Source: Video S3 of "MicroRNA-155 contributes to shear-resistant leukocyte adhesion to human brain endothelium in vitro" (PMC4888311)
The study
The authors flow human leukocyte cell lines over monolayers of the human brain endothelial line hCMEC/D3, a model of the blood–brain barrier, and test whether the level of microRNA-155 in the endothelium affects how leukocytes interact with it under shear.

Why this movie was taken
It is the raised-microRNA-155 condition, to be compared with a scrambled-control movie. The endothelium was transfected with miR-155 precursor (pre-miR-155) and received no cytokines. Jurkat T cells are labelled with the green dye CMFDA; the endothelium is unlabelled. A single green fluorescence (FITC) view is shown. Flow was 0.5 dyn/cm² for 5 min, then 1.5 dyn/cm² for 30 s to challenge cells not firmly attached. 10x objective, 40 images per min (phase-contrast and FITC), stated recording time 5.5 min, field 640 × 480 µm. No clock or scale bar is visible. The small green arrowheads are drawn on, present in both the first and last frames, and not explained in the caption.

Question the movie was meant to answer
How do Jurkat cells behave on this endothelium under low flow, and what happens to them when the flow is raised?

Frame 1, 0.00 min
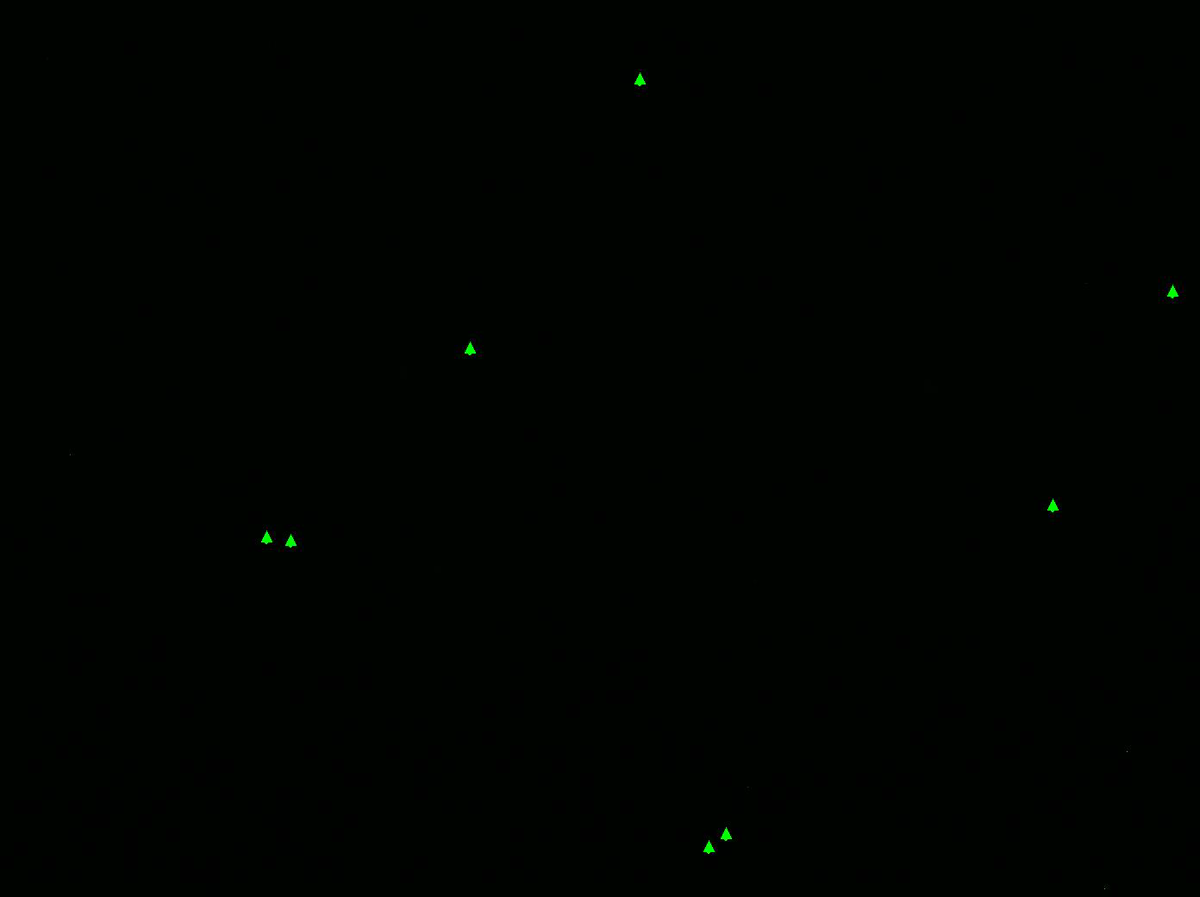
The system is a model of the blood–brain barrier's first encounter with a T cell. Human brain endothelial cells (hCMEC/D3) line the flow chamber, unlabelled and therefore invisible here, and CMFDA-loaded Jurkat T cells are perfused over them. In vessels, a leukocyte is captured from flow by fast, reversible bonds, for example VLA-4 with VCAM-1, and then arrests if integrins such as LFA-1 and VLA-4 hold ICAM-1 and VCAM-1 strongly enough to resist drag. In other human blood–brain barrier models, resting endothelium shows very little VCAM-1 and a variable amount of ICAM-1, and cytokines raise both [PMC10204262]. Here no cytokine was given; the endothelium instead carries excess miR-155, so the test is whether that alone makes it adhesive. Low shear gives T cells time to form bonds, and the later threefold rise in shear stress should pull off those held weakly.

At the start the endothelium holds no clearly recognisable Jurkat cell: even strongly brightened, the field shows only a few faint specks, too weak to identify as cells. The eight bright arrowheads are drawn on and are not T cells; they probably mark sites where cells will matter later. The monolayer therefore begins essentially bare, so T cells that appear and stay can be counted as captured during the recording.

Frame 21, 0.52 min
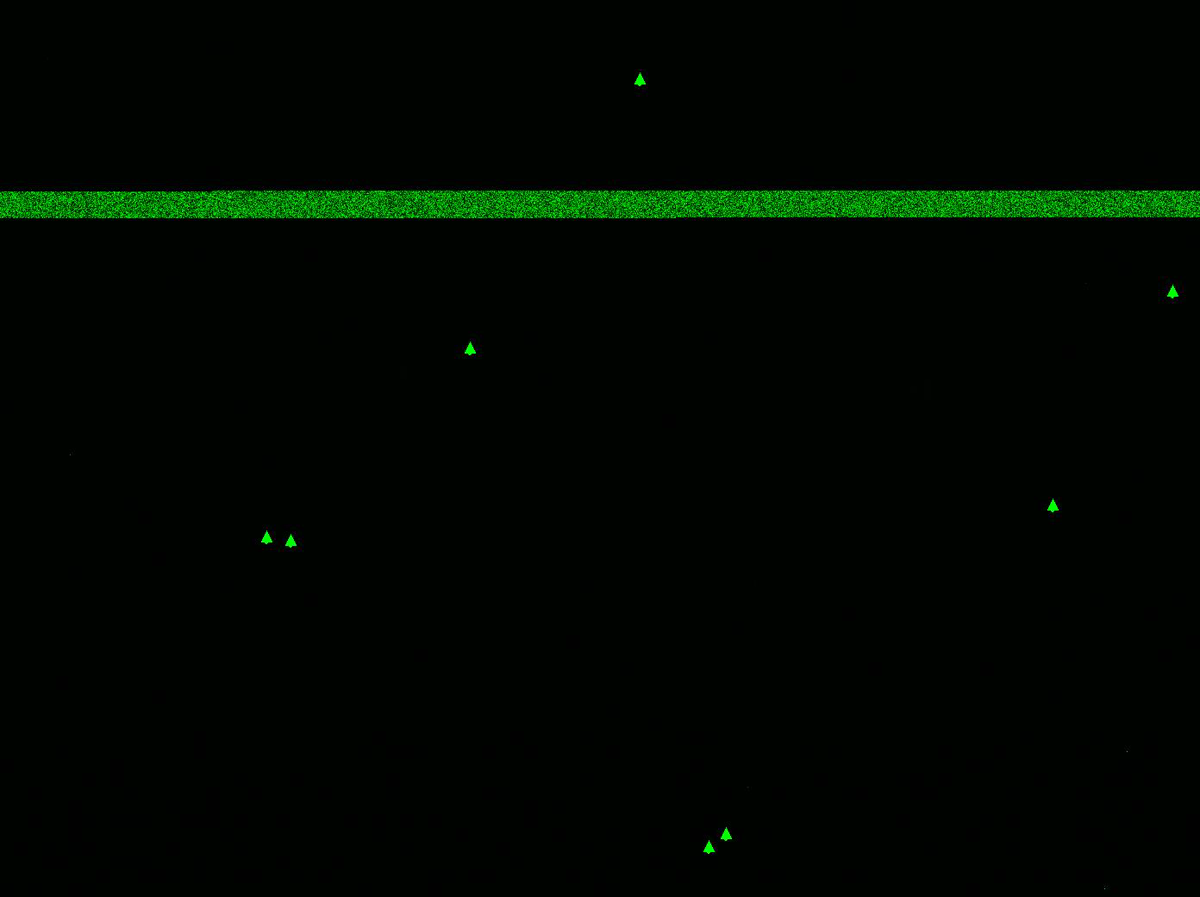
The endothelium has still captured no recognisable Jurkat cell after half a minute: no new cell-like signal appears and stays on the monolayer. The full-width grainy band, present only in the latest frame, is almost certainly a camera or readout fault rather than a stream of labelled T cells.

This does not yet show that the miR-155-loaded endothelium is non-adhesive, because capture needs T cells to reach the surface first. The cell suspension has probably not arrived in this part of the chamber, or arrives too sparsely. At 0.5 dyn/cm², a free cell skimming the wall should travel at a few hundred micrometres per second, by my estimate. It would cross this field in a few seconds, so at one image every 1.5 s it could appear only once or twice, perhaps blurred too faint to see. An arrested cell would instead stay in place from frame to frame, and none does so far.

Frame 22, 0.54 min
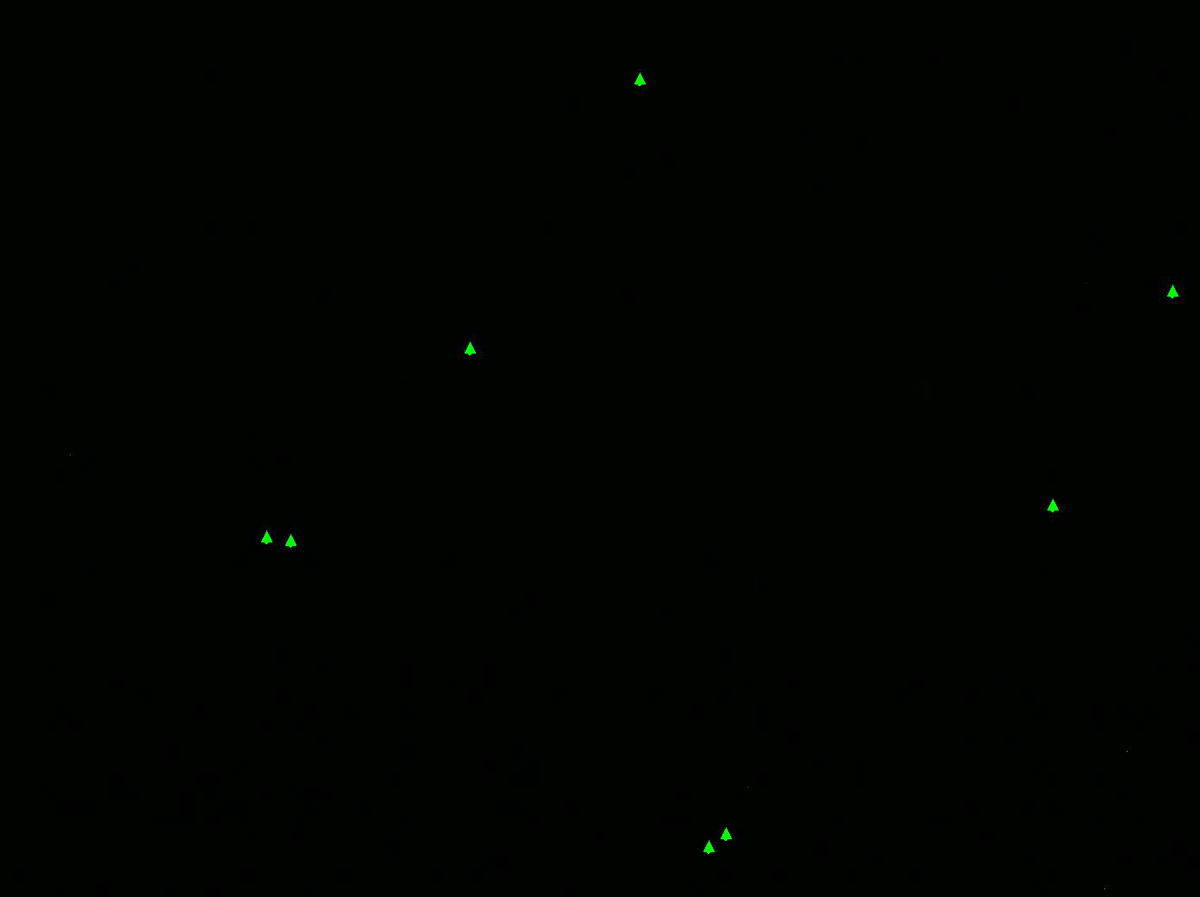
The endothelium still holds no recognisable Jurkat cell, and nothing biological visibly changed over this single 1.5 s step. The grainy band vanished within one image and left no cells behind, which supports the earlier reading of a camera or readout fault rather than a wave of T cells.

The few faint specks keep their positions despite flow, but they are far too small and dim for CMFDA-loaded T cells. They are more likely debris or sensor defects than captured cells. No labelled cell sits beside any of the drawn arrowheads either.

So capture on the miR-155-loaded monolayer has not visibly begun. One step this short cannot separate weak endothelial adhesiveness from T cells that have not yet arrived; that needs cells seen passing or stopping at the surface.

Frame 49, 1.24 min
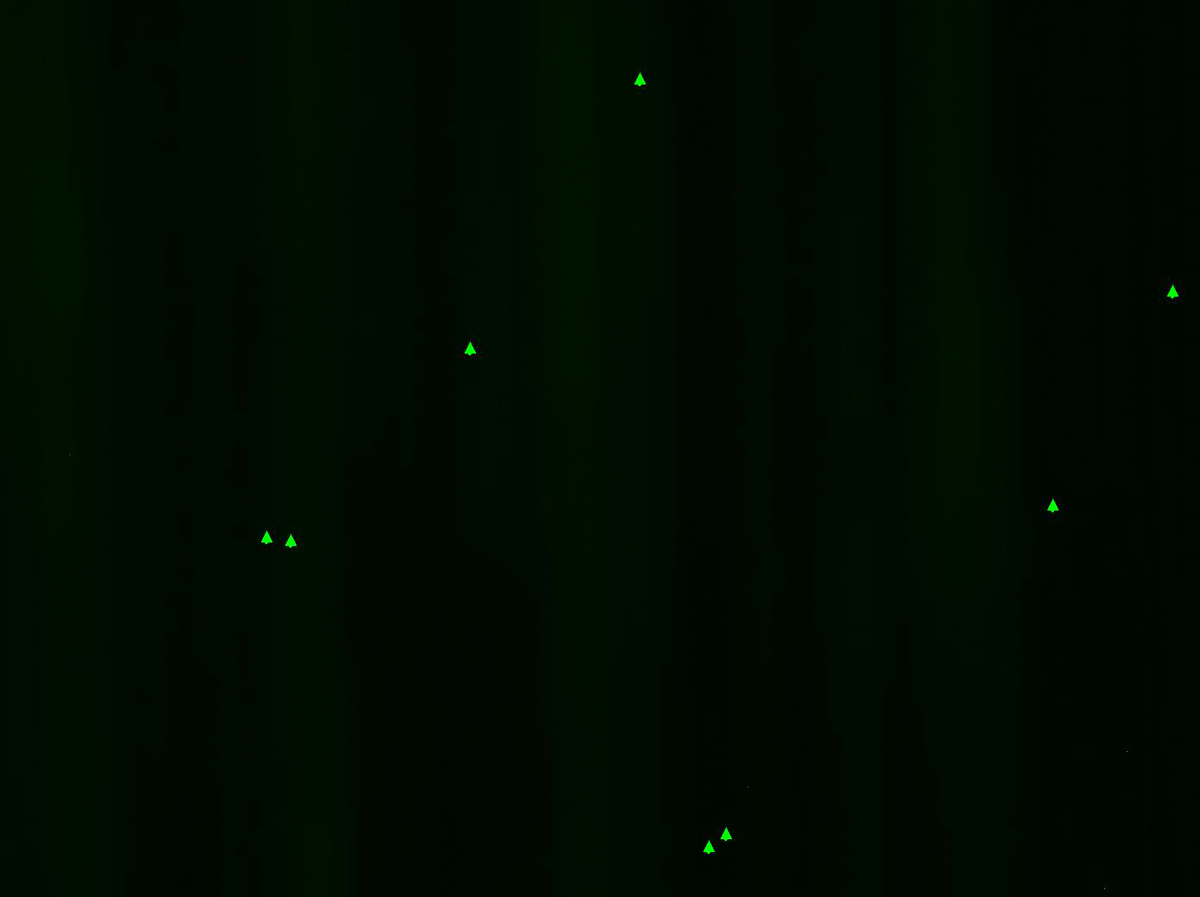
The T-cell suspension has probably now reached this part of the chamber, so capture by the miR-155-loaded endothelium can begin to be tested. The monolayer stayed dark until about 1.01 min. By 1.14 min faint parallel streaks crossed it, and at 1.24 min they were brighter and in different places, as expected if CMFDA-loaded Jurkat cells move far during each exposure and new cells replace them. This supports late arrival as the reason for the empty start; those frames said little about adhesiveness.

The streaks are much wider than a T cell, about 10–12 µm across, so these cells are probably out of focus, travelling above the endothelium. There the flow is faster than at the wall and no adhesion bond can form. The cells must settle before endothelial ligands can engage their integrins. No compact cell signal yet stays on the monolayer, so no arrest is visible. Some streaks end within the field, perhaps because those cells entered or left during the exposure. The streaks give the axis of flow, but not its direction.

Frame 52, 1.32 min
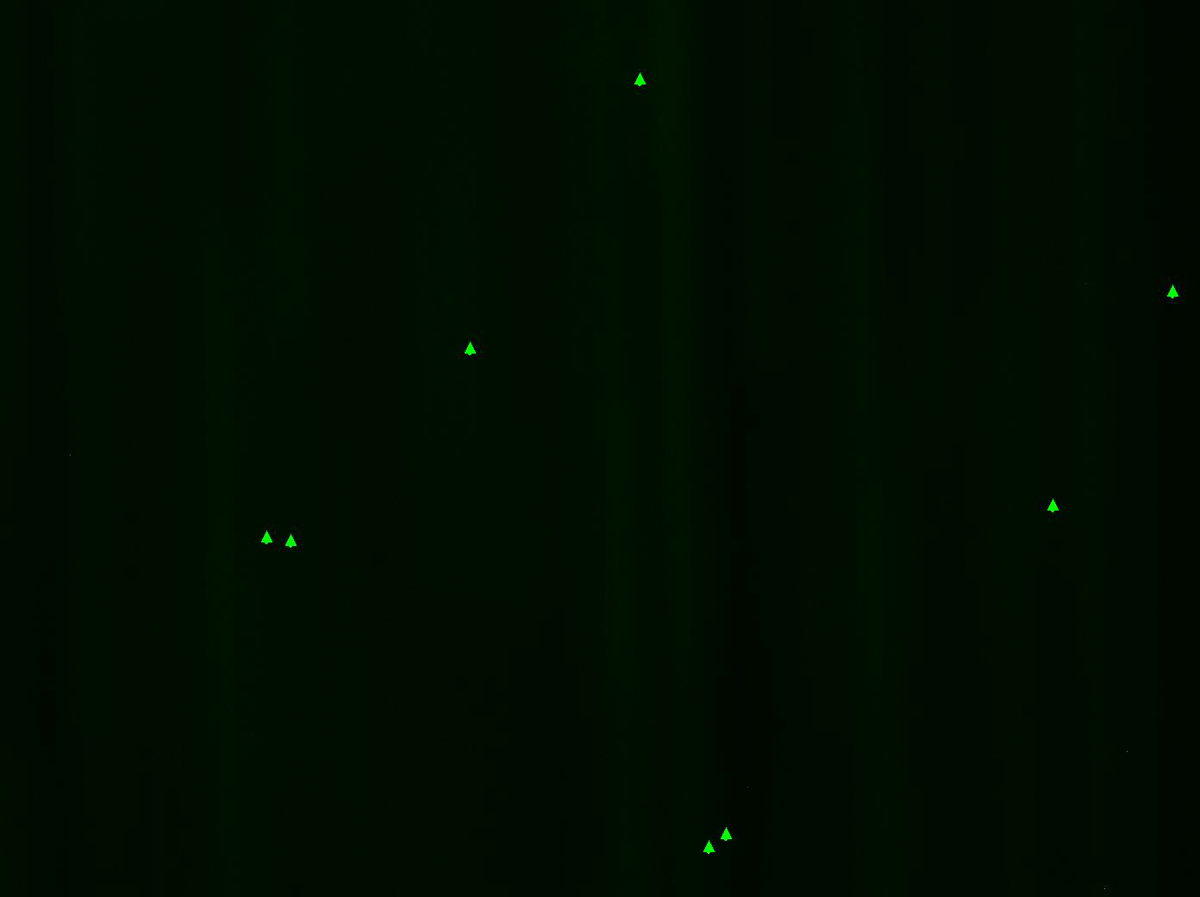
More Jurkat cells are now passing over the miR-155-loaded endothelium, and some are probably travelling closer to it. Over these 5 s the diffuse CMFDA signal spread and filled most of the dark gaps between streaks, as expected if more cells occupy the fluid above and their blurred light overlaps. Several of the newest streaks are only about 15 µm wide, close to a T cell's own width, whereas the earlier ones were about twice that or more. These cells are therefore probably nearer the focal plane, if that is set on the monolayer. The order fits laminar flow, in which midstream cells arrive first and slower cells near the wall follow.

Proximity is not yet adhesion. The streaks occupy new lanes in each image, and no compact cell stays on the monolayer or beside an arrowhead. The endothelium's adhesiveness is only starting to be tested; a few seconds without arrest say little about it.

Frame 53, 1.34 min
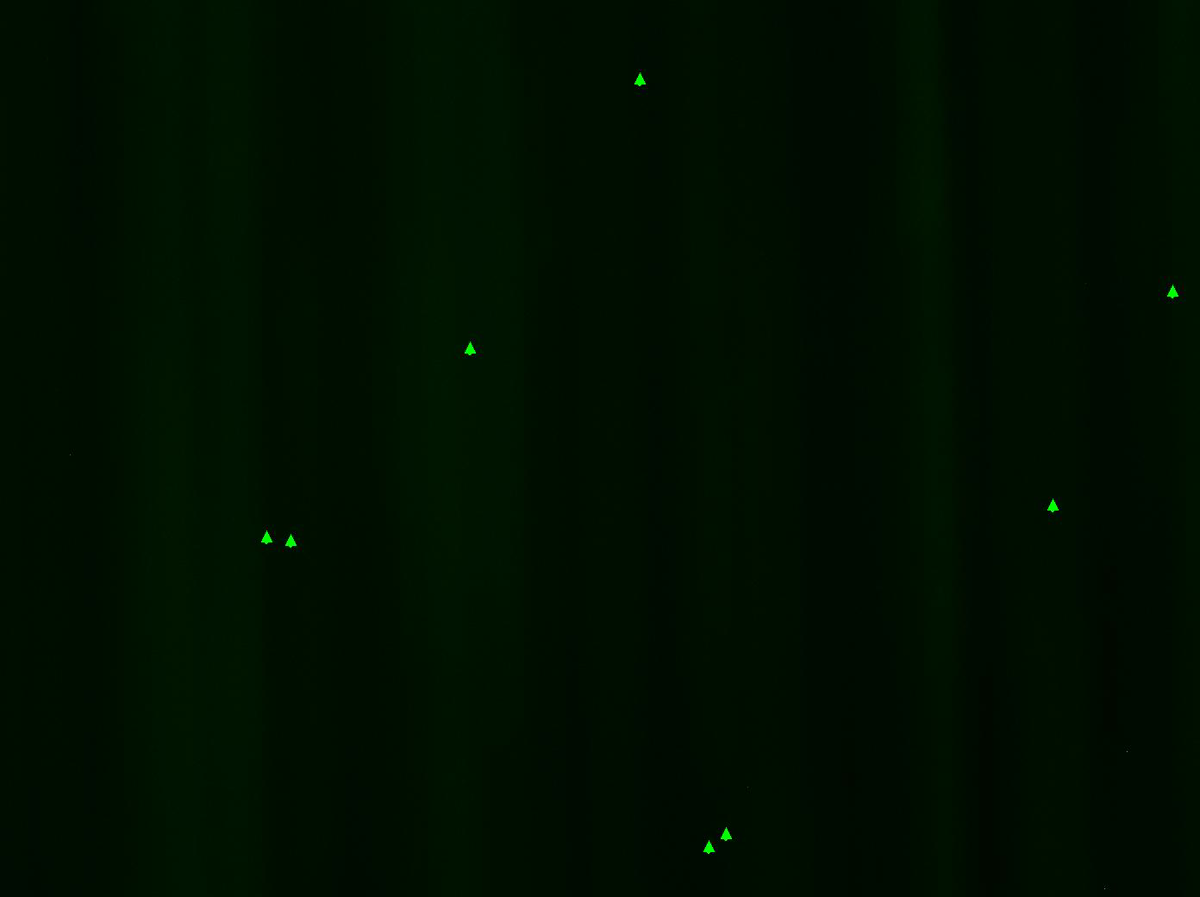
No Jurkat cell was captured in this 1.5 s step; the T cells simply kept streaming over the miR-155-loaded endothelium. Every prominent streak of the previous image is gone, including the narrow ones that probably came from cells nearer the monolayer, and other lanes are now lit. Those cells were therefore not held: an arrested cell would have stayed as a compact CMFDA signal, and none lies on the monolayer or beside an arrowhead.

The main bands are now about 30–70 µm wide, and some run the full length of the field. They probably come from cells well above the endothelium, where flow is faster and focus poorer, or from several cells blurring together. The earlier hint that traffic was shifting toward the wall is thus not sustained here; the mix of heights probably varies from image to image. Cells out of reach of endothelial ligands cannot test adhesiveness, so the absence of arrest still says little about miR-155.

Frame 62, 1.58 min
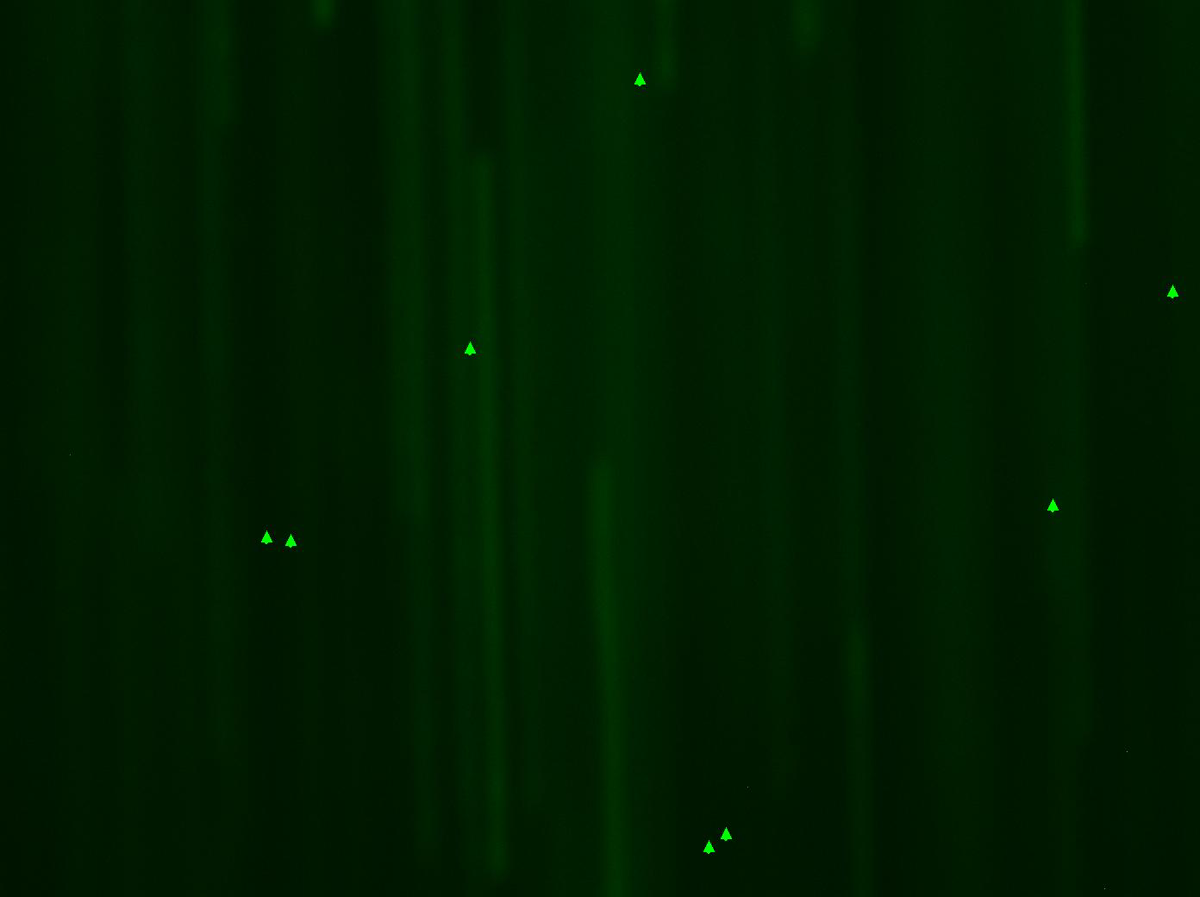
More Jurkat cells are now travelling close to the miR-155-loaded endothelium, so its adhesiveness is beginning to be tested. Diffuse CMFDA light rose mainly from about 1.50 min, as expected if more cells fill the fluid above. Narrow streaks, about 10–15 µm wide and so near a T cell's own width, also became more common and brighter, and several have both ends inside the field. The near-wall shift I doubted at 1.34 min now looks real, and fits slower near-wall cells arriving after the midstream ones.

The longest complete streak spans roughly 390 µm. Because an exposure cannot exceed the 1.5 s frame interval, that cell moved at 260 µm/s or more. In other systems, leukocytes rolling on bonds usually move at tens of micrometres per second or less, so it was probably drifting freely.

Streaks pass near some arrowheads, but no compact cell remains there or elsewhere on the monolayer: no arrest yet.

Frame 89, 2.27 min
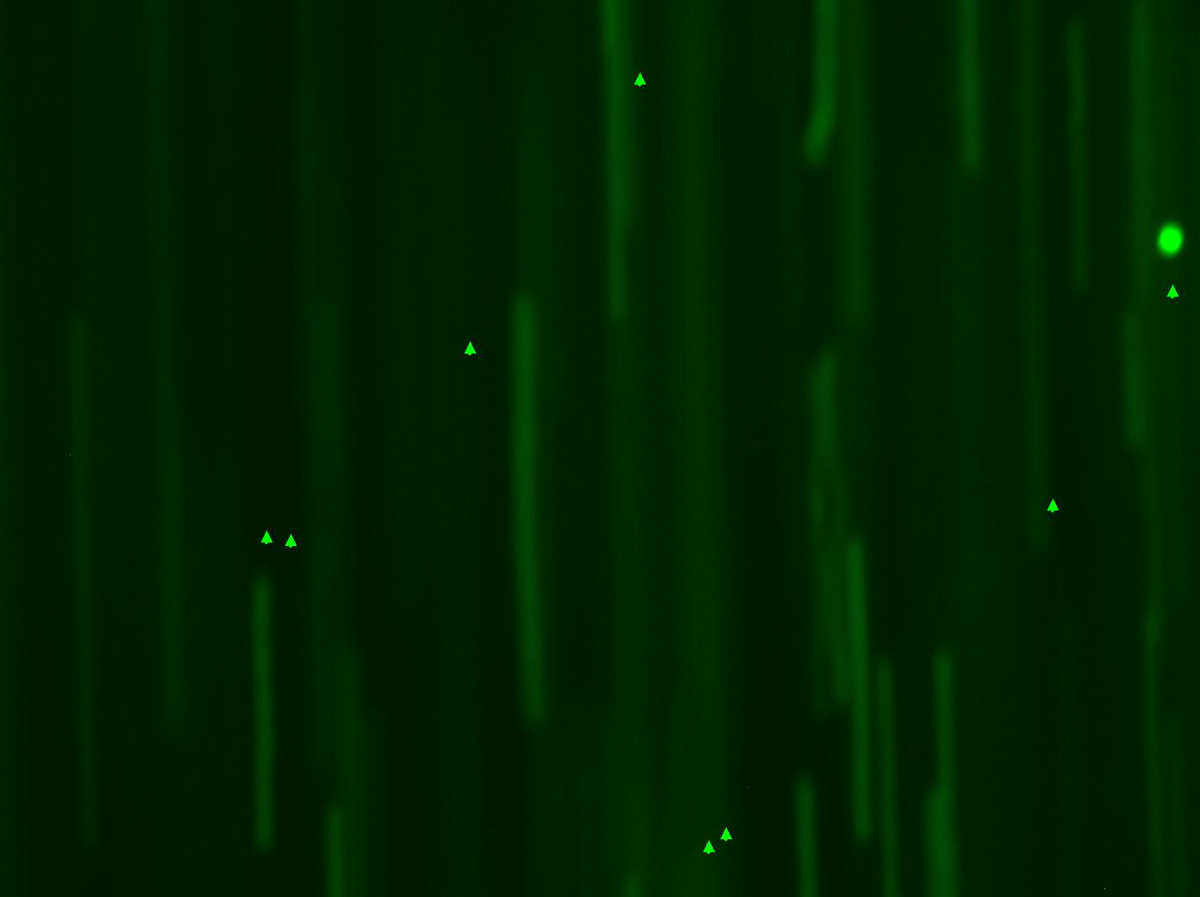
The miR-155-loaded endothelium has made its first contact with a T cell that outlasts a single image. A compact, bright Jurkat cell, about 14 by 17 µm, appeared at 2.25 min just upstream of the arrowhead near the field's edge, where none was visible at 2.17 min. It is still there at 2.27 min, only about 2 µm farther along the flow axis. A cell held nearly still concentrates its CMFDA light in one spot instead of smearing it along a lane. Two images cannot yet separate firm arrest from a brief tether.

Tethering without arrest was probably seen at 1.91 min: near the opposite lateral edge, another cell formed a bright spot joined to faint streaks before and behind it, as if it paused during the exposure, and was gone in the next image. A second spot at 2.25 min was just as brief. Short-lived bonds such as VLA-4–VCAM-1 could explain this, though the bonds are not visible.

Many more cells now skim the monolayer, leaving sharper streaks often 130–230 µm long, shorter than before, so probably slower and nearer the wall. Nearly all pass unheld. Capture is therefore inefficient so far, and without the control it cannot be credited to miR-155.

